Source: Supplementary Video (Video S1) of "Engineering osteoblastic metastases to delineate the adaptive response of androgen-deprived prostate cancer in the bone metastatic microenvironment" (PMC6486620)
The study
The authors grow primary human osteoprogenitor cells on melt-electrowritten polymer scaffolds to make a mineralized osteoblast-derived microtissue (hOBMT), add human prostate cancer cell lines, and test what androgen deprivation does in this setting.

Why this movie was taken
It is part of the live imaging used to track cancer cells on the hOBMT after attachment. Cancer cells express mKO2 (red); the microtissue is not labelled. The lines in the study are LNCaP (androgen receptor-positive, androgen-dependent), C4-2B (receptor-positive, androgen-independent) and PC3 (receptor-negative), in PCa-Norm (10% normal serum) or PCa-AD (10% charcoal-stripped serum, no detectable DHT). Clips seem to be joined in sequence; a fading label in the last frame reads "PC3 on hOBMT in PCa-AD". The first frame has no readable label, so its cell line and medium, and the clip order, are unsure. Epifluorescence images were taken every 20 min for 48 h. The scale bar appears to read 100 µm; the printed clock is not clearly legible.

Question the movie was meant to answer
How do the cancer cells move and change in number on the microtissue, and does this differ between cell lines or media?

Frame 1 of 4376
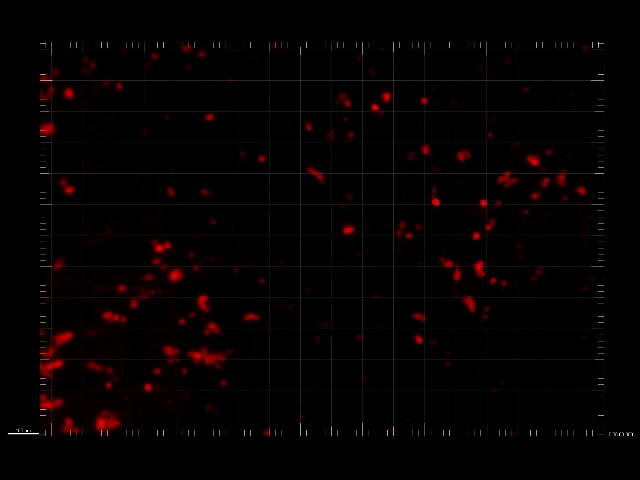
Human prostate cancer cells have settled on a living bone-like tissue: osteoprogenitors grown on a printed polymer scaffold have become osteoblast-lineage cells and laid down a mineralized, collagen-rich matrix. That matrix offers the cancer cells adhesion sites and guidance for movement, while the bone cells can supply growth factors. Only the cancer cells carry mKO2, so the dark areas between them are probably microtissue rather than empty space.

In receptor-positive prostate cells, androgen binds the androgen receptor, which enters the nucleus and drives genes for growth and survival. Charcoal-stripped serum removes that ligand. LNCaP should feel the loss most and C4-2B less, while PC3, lacking the receptor, should be largely indifferent unless the bone cells themselves respond. Motility and cell number over 48 h are the readouts.

At the start, the population is sparse and uneven: many cells sit singly and compact, others form clumps or short chains, and a few are elongated, which suggests spreading or alignment along matrix, though touching neighbours could look the same. The patchiness probably reflects seeding and uneven attachment. Dim cells may lie deeper in the tissue or express less mKO2. One frame cannot show migration or division, and this clip's cell line and medium are unknown.

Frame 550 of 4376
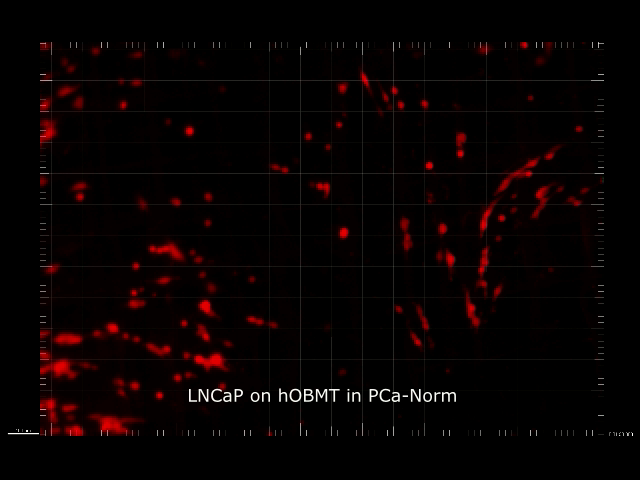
These are LNCaP cells in normal serum, with androgen available; cell positions carry over from the opening frame, so that frame belongs to the same clip. The cells are spreading and taking their orientation from the microtissue. On the side that began as scattered, mostly compact cells, neighbours gradually lengthen and line up, most clearly in the later half of the interval, until they form a long curved file with shorter parallel streaks beside it. A shared direction among separate cells favours contact guidance: integrins probably grip aligned collagen or osteoblast-lineage cells, and actomyosin polarises the cell along that track. Reshaping of the tissue itself could also draw the cells into line.

The response is uneven. The dense group on the opposite side stays largely in place while its members stretch, separate and regroup, and one isolated cell in between remains round and barely moves. Another lone cell in this middle zone rounds up, then becomes two equal touching bodies within about half an hour, with no neighbour close enough to supply the second, so it most probably divided. Even so, the number of separate bodies shows no clear rise, and merging blurs the count, so androgen-supported net growth cannot yet be judged.

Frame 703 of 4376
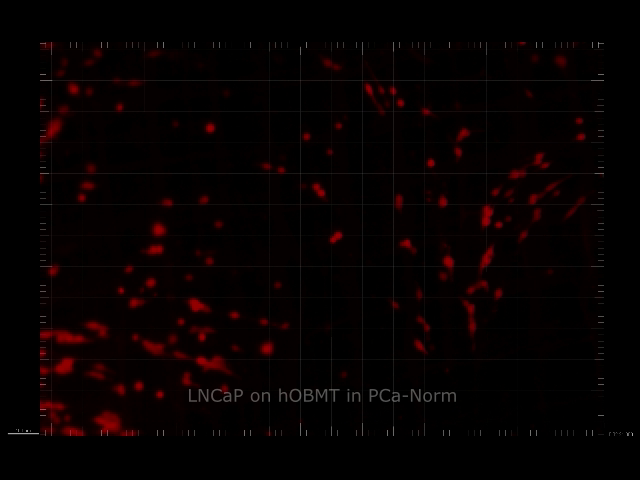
The aligned LNCaP cells are loosening their file: the continuous curved chain breaks into separate cells and short spindles, many still pointing along the old track. One cell near its far end moves outward and comes to rest beside another. The guiding cue therefore seems to persist while cell-cell contacts stay weak and temporary, although pulling by the unlabelled bone cells could also separate them.

In the dense group, a cell stretches away from a small cluster, holds a spindle shape, then quickly rounds up. Release of its rear adhesions followed by actomyosin contraction would explain this; rounding for mitosis is possible, but no daughters appear. A bright round cell also appears abruptly at the group's edge, probably settling from the medium or entering focus.

The isolated round cell finally lengthens into two touching lobes, suggestive of division, which androgen would support, but one event does not establish growth. The closing dimness is the clip's fade-out, not mKO2 loss.

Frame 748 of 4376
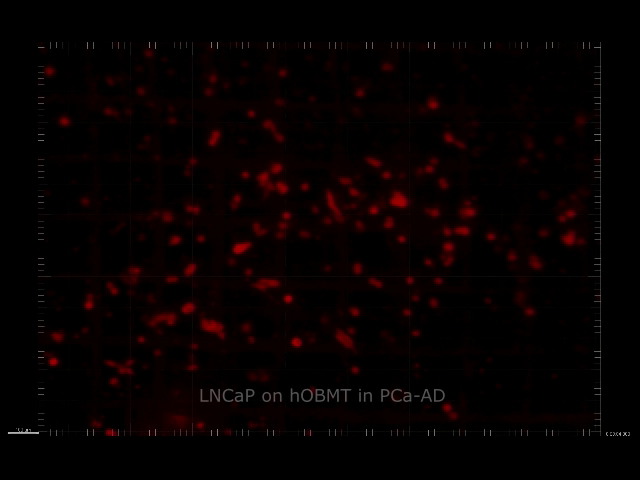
This is a new LNCaP culture, now in androgen-depleted medium, so it is a different population on a different microtissue and not the earlier cells after treatment. Without ligand, the androgen receptor should stay mostly cytoplasmic and chaperone-bound, and its growth programme should weaken. In other cultures, LNCaP cells deprived of androgen mainly slow their cycle and do not die at once, so any effect within 48 h may be modest.

These cells start out widely dispersed. Most are compact singles or pairs, with some small clumps and a few short spindles or branched outlines, and they form no long aligned file like the one in normal serum. Those shapes are the starting state, so they cannot be credited to deprivation. Faint crossing bands behind the cells may be scaffold fibres, a possible coarse guide for the tissue.

Nothing has visibly moved or divided yet; the rising mKO2 brightness is only the clip fading in.

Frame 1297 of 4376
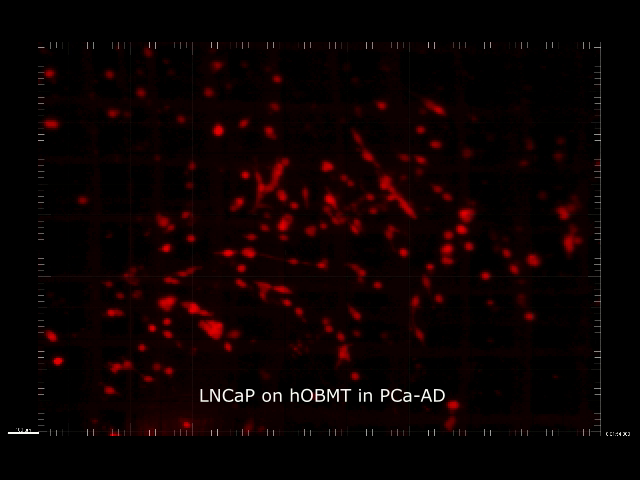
Androgen-deprived LNCaP cells spread, polarise and disperse along local tracks, so early movement on this bone tissue does not need added androgen. In the central region, a compact cell or small clump unpacks: bodies move outward one after another along a line and end as a row joined by thin processes. These could be division products or separated neighbours. Nearby, a cluster becomes star-shaped, then opens into a branched pair of arms, while other cells lengthen gradually into a long oblique file.

Directions agree locally but differ between regions, and many run oblique to the faint crossing bands. If those bands are scaffold fibres, finer collagen or aligned bone cells are the more likely guide. Integrin adhesion and actomyosin probably drive the extension. Deprived LNCaP can grow neurite-like processes in other cultures, but thin trailing tails would look the same.

Some cells probably still divide: right of centre a spindle rounds up and within an hour or two becomes two bodies that drift apart, and a small round cell above it later resolves into a separating pair. Yet separate bodies do not increase overall, and many peripheral cells stay round and nearly stationary. Deprivation has therefore not stopped every division, but net growth is not shown.

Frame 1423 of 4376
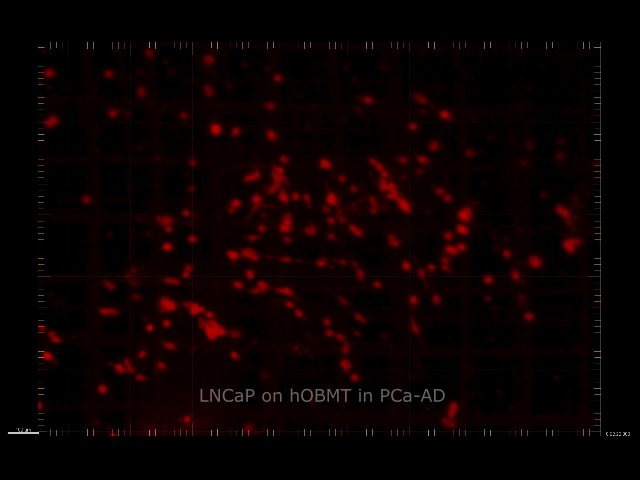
The androgen-deprived LNCaP cells are now shortening and regrouping along their tracks more than spreading. In the long oblique file, the outermost cell draws in its thin extension around the middle of the interval, within about an hour and a half, and moves inward toward its neighbours; the file then stays shorter, thicker and knobbly, at the same angle. Retraction of one end by actomyosin, with the other end still gripping the track, would do this, so guidance persists while motion along it can reverse. Pulling by unlabelled bone cells could also gather the file.

The branched pair of arms comes apart. The thin arm pinches off as a small separate body, which then meets the round cell already lying beside it, and the two form a short rod. The thicker remainder slowly parts into a lobed clump and a tapered cell. The arms were thus several loosely attached cells exchanging partners. Late on, the knob in the middle of the oblique file opens into two limbs, so it too probably holds more than one cell.

The row joined by thin processes persists, and many peripheral cells remain round. LNCaP thus stays motile without added androgen, but no clear net growth or loss is visible. The final dimming is fade-out.

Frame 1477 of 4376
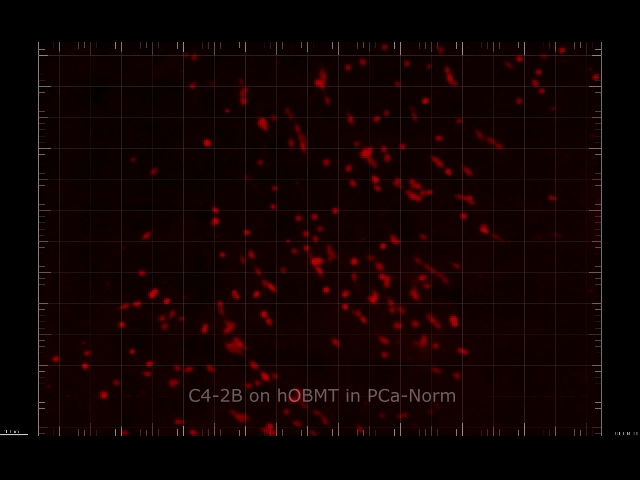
This is now a separate culture of C4-2B cells in normal serum, so androgen is available. C4-2B descends from LNCaP through passage in castrated mice with bone stromal cells. Its androgen receptor still responds to ligand, but the cells depend on it less for growth. This clip therefore gives the androgen-supplied baseline for C4-2B.

The C4-2B cells begin dispersed, mostly as compact singles and pairs with a few small clumps. Many spindles and short files in separate parts of the tissue already share a similar oblique direction. Early polarisation along aligned collagen or osteoblast-lineage cells, during attachment before this clip begins, would explain this, although touching neighbours can mimic an elongated cell. More spindles are present than at the start of the deprived LNCaP clip, but differences in tissue alignment or attachment time could account for that as well as cell line.

No cell visibly moves or divides yet, and the rising mKO2 signal is the clip fading in.

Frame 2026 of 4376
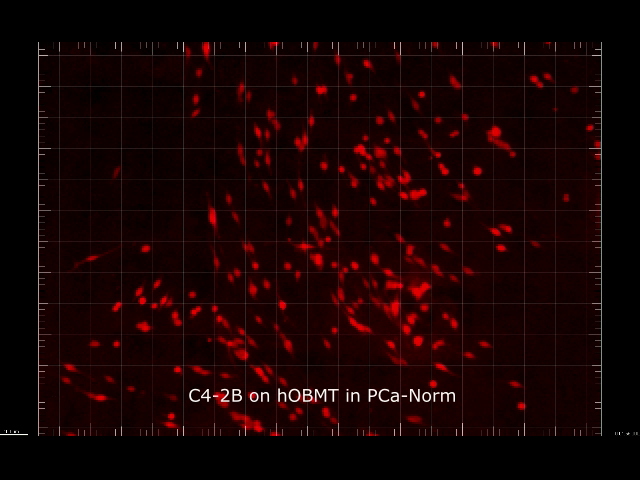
The androgen-supplied C4-2B cells are spreading and polarising across most of the tissue, as integrin grip and actomyosin tension along a local track would produce. Most of the shape change comes in the first half of the interval. A compact stack of cells left of centre lengthens into steep spindles, and round singles at the lower-left edge become shallow oblique ones. One outlying cell sends long thin processes along yet another direction and holds that shape. Neighbours thus agree locally while regions differ, and a curved band of spindles forms beside the dense lower-right group late on. This supports guidance by regional collagen or bone-cell alignment, rather than one tissue-wide cue.

The dense groups keep exchanging neighbours without emptying, and a patch on the left stays mostly rounded, so adhesion or readiness to move varies. Some cells divide: below the centre a lone round cell becomes two-lobed, lengthens and parts into two bodies that move away from each other over about three hours, with no neighbour near enough to confuse it. Separate bodies rise by roughly a tenth, mostly in the later half, which fits slow proliferation under androgen, though unpacking clumps, cells entering the field or focus, and brightening mKO2 also contribute.

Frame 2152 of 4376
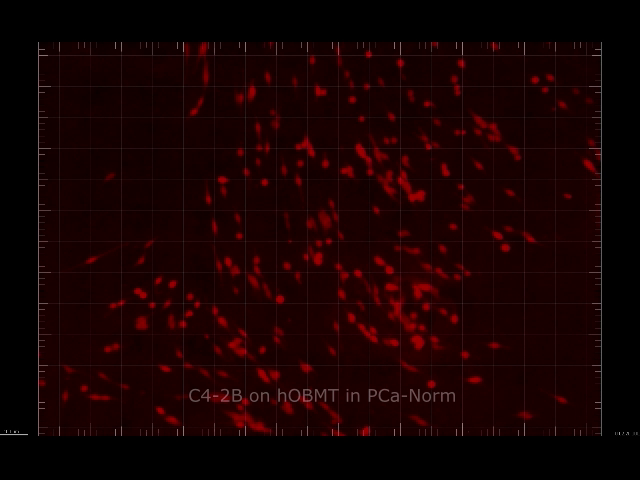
The androgen-supplied C4-2B cells keep remodelling to the end of their clip, shortening, separating and re-extending along the same local tracks. The curved band beside the dense lower-right group breaks into compact bodies midway, lines up again, then turns beaded without losing its course, so guidance outlasts individual contacts. A compact clump at upper right loosens into an oblique row, and late on cells near the top edge lengthen into a thin curved file. Cycles of integrin attachment and actomyosin contraction would explain this, with bone-cell pulling as an alternative.

Two divisions can be followed. Left of centre, a steep spindle parts into two bodies; the upper one rounds up for an hour or so, splits into two touching cells, and these move apart along the steep local axis and re-spread as spindles. The round cell beside the outlying branched cell, with no neighbour near, becomes two-lobed within about half an hour, flattens into a thin double spindle and ends as two separate cells. Daughters thus seem to return to the mother's local direction.

The left patch stays mostly rounded. C4-2B is both motile and dividing here, but two events do not give a growth rate; the last dimming is fade-out.

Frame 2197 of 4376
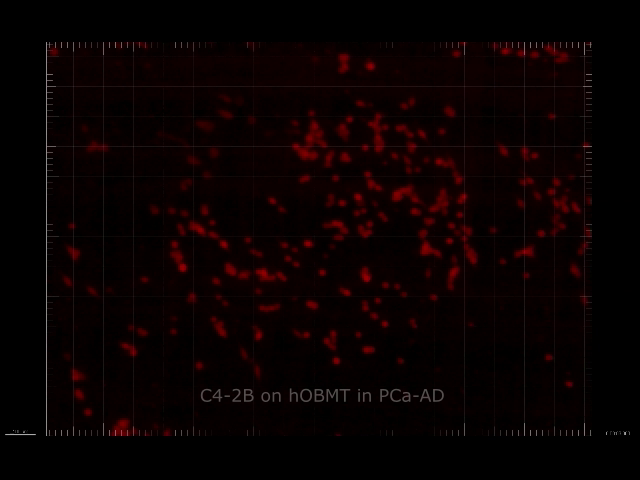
This is a new C4-2B culture, now in androgen-depleted medium, so the change from many spindles to mostly compact cells reflects a different population on another microtissue, not cells retracting after withdrawal. C4-2B should tolerate this medium better than LNCaP. In other work its androgen receptor stays partly active at very low ligand, and bone-cell factors such as IL-6 or IGFs can support growth and survival signalling. Charcoal stripping also removes other steroids and lipophilic factors, so any effect need not be purely androgenic.

The C4-2B cells begin as rounded singles, pairs and small clumps, densest in the upper centre, with curved rows along that group's outer side and an oblique band to its left. The rows suggest early guidance by collagen or bone cells, though patchy seeding could also produce them. Fewer spindles than in the androgen-supplied C4-2B baseline may mean less spreading so far, from shorter attachment, tissue differences or the medium.

No cell visibly moves or divides yet; the clip has only faded in.

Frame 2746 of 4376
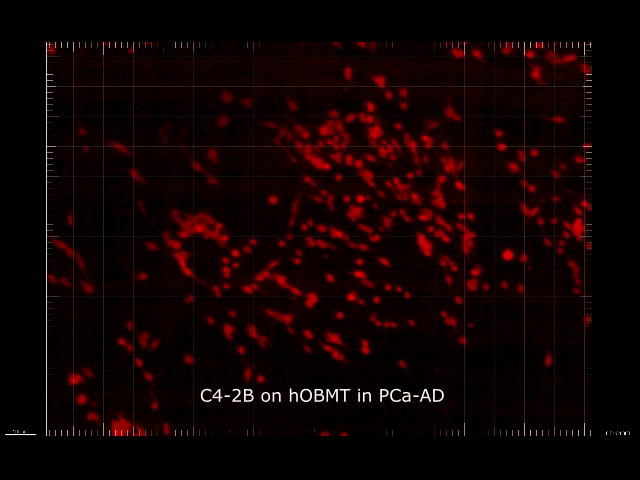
The androgen-deprived C4-2B cells now spread and align, so the compact shapes at the start were probably an early stage of attachment and not a block imposed by the medium. Change is modest at first. Later, the dense upper-centre group loosens into short spindles sharing an oblique direction, while cells at the far left lengthen into long thin ones. The left group curls into an arch, and one thin cell beside the centre extends steeply across its neighbours' direction, again favouring local guidance by collagen or bone cells, with integrin grip and actomyosin probably driving it.

The cells also divide without added androgen: a lone round cell below the dense group splits into two bodies that stay apart. Separate bodies rise by nearly a fifth, more than brightness alone would explain, though clumps unpacking and cells moving in add to it. In other work, osteoblast-conditioned medium pushes C4-2B into cycle while lowering receptor activity (PMC8711264), so bone-cell factors may help here.

On the right, a large bright cell leaves a small cluster, wanders off, comes back, then rounds up and stays round for many hours. That suits a viable cell losing its grip and settling better than ordinary mitosis.

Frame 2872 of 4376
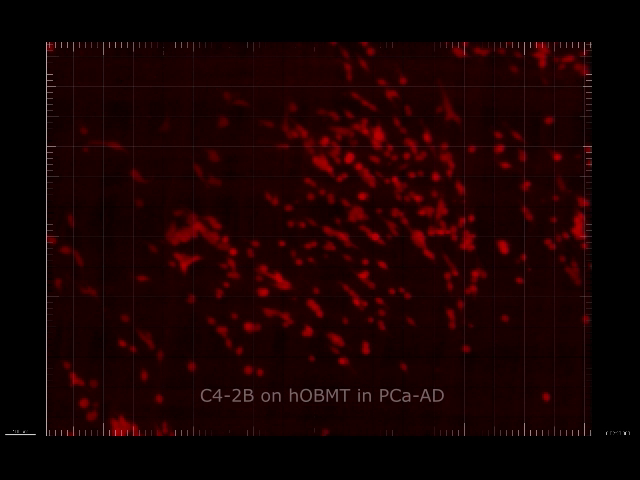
The androgen-deprived C4-2B cells keep remodelling to the end of their clip, so their motility persists without added androgen. In the central field, more short spindles settle into one oblique direction, as adhesion along guiding collagen or bone cells would produce. The steep thin cell that crossed them shortens early, breaks into shorter bodies and is lost as a distinct process.

Beside it, a lone oval cell rounds up, becomes two-lobed within about half an hour, and the two halves then spread in different directions, joined in a V, before drawing into an oblique pair. Rounding followed at once by two equal halves, with no neighbour close, is best read as division, the daughters testing separate adhesions as they re-spread; one cell putting out two branches is the less likely alternative.

The dense upper group also spreads outward, with more spindles near the top edge. At the left, the arch loses its lower limb to a separate, angular body, and the long far-left cells shorten, so contraction accompanies extension.

The large round cell on the right becomes lobed and then elongates; late spreading or division is possible. Division thus goes on without added androgen, but net growth over this short stretch is unproven, and the final dimming is fade-out.

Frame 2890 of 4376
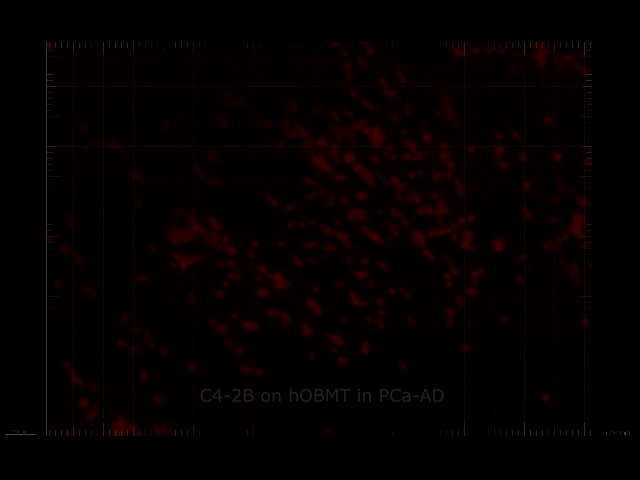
The androgen-deprived C4-2B cells keep their positions and shared oblique alignment as the clip closes, with only small local changes, so adhesion to the tissue is stable over this short stretch. The large cell right of the dense group, which had just elongated, draws back into a compact round body. Its elongation was therefore brief and reversible, which weakens my suggestion of late spreading; actomyosin contraction on weak adhesions fits better. Rounding for mitosis is possible, but no daughters appear.

At the dense group's right edge, a short row of touching cells tilts and lengthens toward the neighbour beyond it, forming a thin bridge. One cell extending a process or several cells sliding into contact would look the same.

The uniform dimming is fade-out, not death or mKO2 loss. C4-2B thus ends this clip attached and motile without added androgen, with growth still unproven.

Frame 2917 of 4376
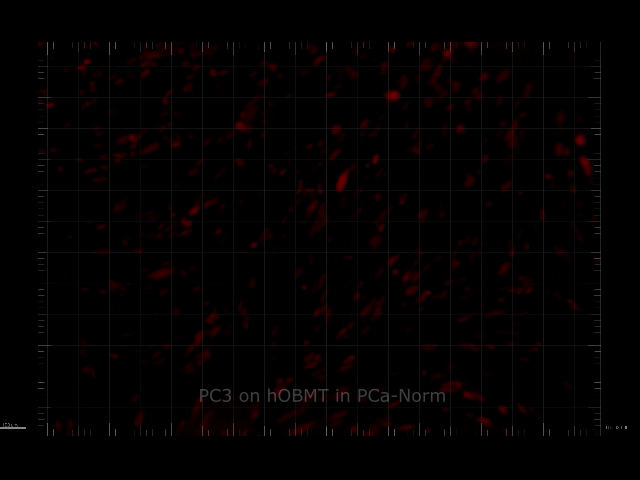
These are PC3 cells in normal serum, a new culture on another microtissue. PC3 came from a bone metastasis and lacks working androgen receptor signalling, so androgen here should not drive its growth directly. Loss of PTEN keeps its PI3K-AKT pathway active, and serum and bone-cell factors can still act on it.

The PC3 cells start widely dispersed, and many are already slender spindles. They lie at a shallow slant in the upper left, more steeply through the centre, and tilt the other way toward the lower right. This regional pattern suggests early polarisation along local collagen or bone cells. PC3's more mesenchymal character could help, but attachment time and tissue differences could also explain it. A few very bright cells among many dim ones probably differ in mKO2 expression or depth.

No migration or division is evident during the fade-in. The thin regular lines are a display grid, unlike the broad bands behind the deprived LNCaP cells, so they say nothing about the scaffold.

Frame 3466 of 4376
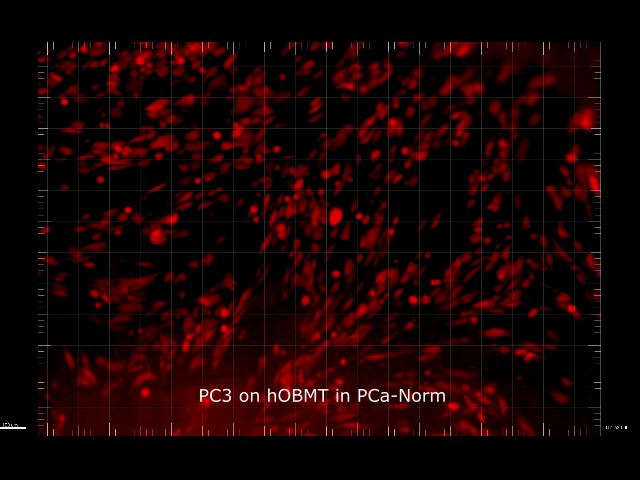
The PC3 cells are filling the tissue while keeping its regional directions, giving this movie's strongest sign of population growth so far. Well after the fade-in ended, separate bodies keep increasing across most regions, steadily and not in one burst, to roughly one and a half times the starting number. Divisions contribute directly: right of centre, a spindle rounds up, parts into two round bodies, and both move apart and re-spread within about three hours. In other cultures PC3 doubles in roughly a day or somewhat longer. Proliferation is probably driven by serum factors and active PI3K-AKT, since these cells do not need androgen receptor signalling. Cells moving in or into focus, and brightening mKO2, could add to the rise.

In the lower half, sparse spindles thicken into two oblique streams that hold their slant, with a thinly populated gap between them. Newcomers thus take up the existing orientation, through collagen or bone-cell guidance or crowding by aligned neighbours. The large bright spindle near the centre shuttles along its own axis, down, back up and down again, repeatedly shortening to a near-round form and stretching out, and ends round. It makes no daughters, so this is cyclic grip and contraction. The growing haze below probably comes from out-of-focus cells, so counts there are unreliable.

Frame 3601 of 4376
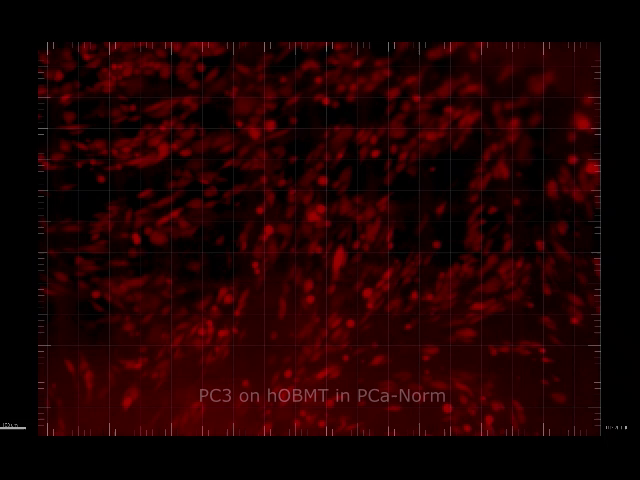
The PC3 cells end this clip dense, motile and still regionally aligned, so crowding has neither stopped their movement nor erased the tissue's directional cues. The oblique streams gain a few more bodies and spindles encroach on the gap between them, while a patch right of centre stays sparse. This supports continued growth in serum, though cells also arrive by migration.

The large bright cell near the centre stays rounded through most of the interval while drifting downward, then tapers and becomes a spindle along the local slant. No daughters appear. If the clip spans 48 h, it was round for several hours, too long for ordinary mitosis. A reversible switch from weakly attached, contractile movement to integrin-based spreading fits better; a failed division is possible.

At the right edge, a body emerges inward from the bright cluster, by migration or division. Other small round cells come and go without traceable daughters. The closing dimness and spreading haze accompany the fade-out and do not show cell loss.

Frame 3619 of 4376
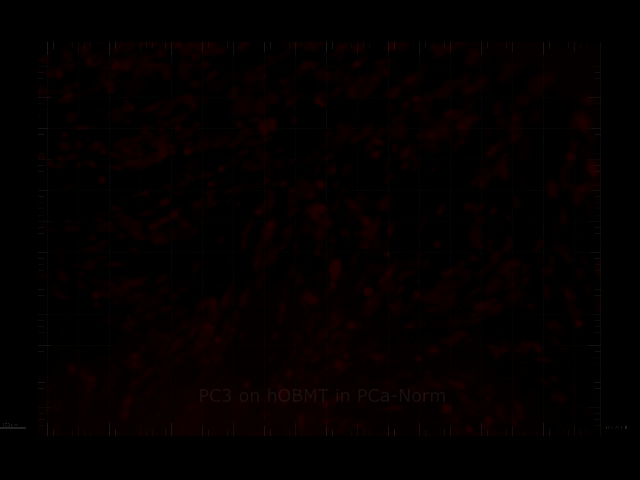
The PC3 cells finish this clip attached and aligned. The oblique streams and the sparse patch right of centre are preserved, while individual cells keep changing shape. If the clip spans 48 h, this stretch is only about an hour, enough for adhesion and contraction to change but too short to judge growth.

The large bright cell near the centre, which had just become a spindle, turns club-shaped: its body thickens, shifts slightly downward and keeps a tapered end below. Its spread state is again short-lived, as in its earlier cycles of stretching and rounding, which fits repeated weak adhesion and actomyosin contraction. Renewed rounding before mitosis remains possible, but no daughters appear.

Just below and to its left, two separate round cells come into contact and form one lump. Dividing cells would separate instead, so this is probably migration or being drawn together by the tissue. The loss of mKO2 brightness across the whole field is the clip's fade-out, not death.

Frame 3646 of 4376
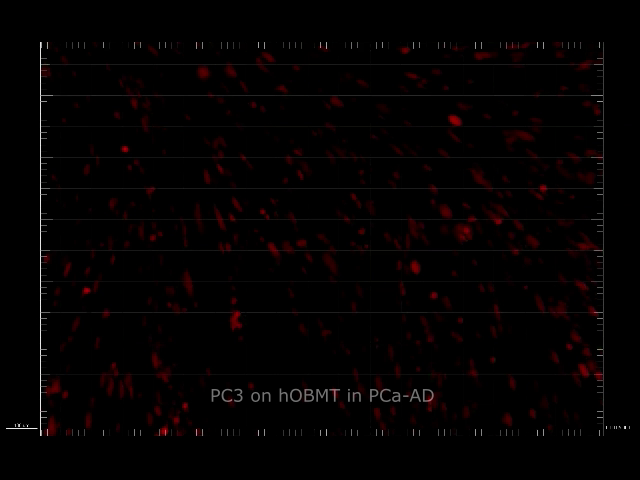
These are PC3 cells in androgen-depleted medium, a fresh culture on another microtissue, so the drop from a crowded field to sparse cells is not deprivation killing them. With no working receptor, PC3 has no direct androgen signal to lose. Any effect should come indirectly, through androgen-responsive bone cells or other lipophilic factors removed by charcoal. If growth here matches the filling seen in normal serum, androgen independence is supported.

The PC3 cells begin mostly as separate singles, many already slender spindles, much as in the normal-serum clip. Their axes fan across the tissue, slanting one way at upper right, steepening toward the centre and tilting the opposite way at lower left. This suggests that polarisation along collagen or bone cells began during attachment, without added androgen.

Right of centre, a bright round cell becomes slightly oval and a lumpy neighbour rounds up, probably through actomyosin remodelling. No division is visible, and the general brightening is fade-in.

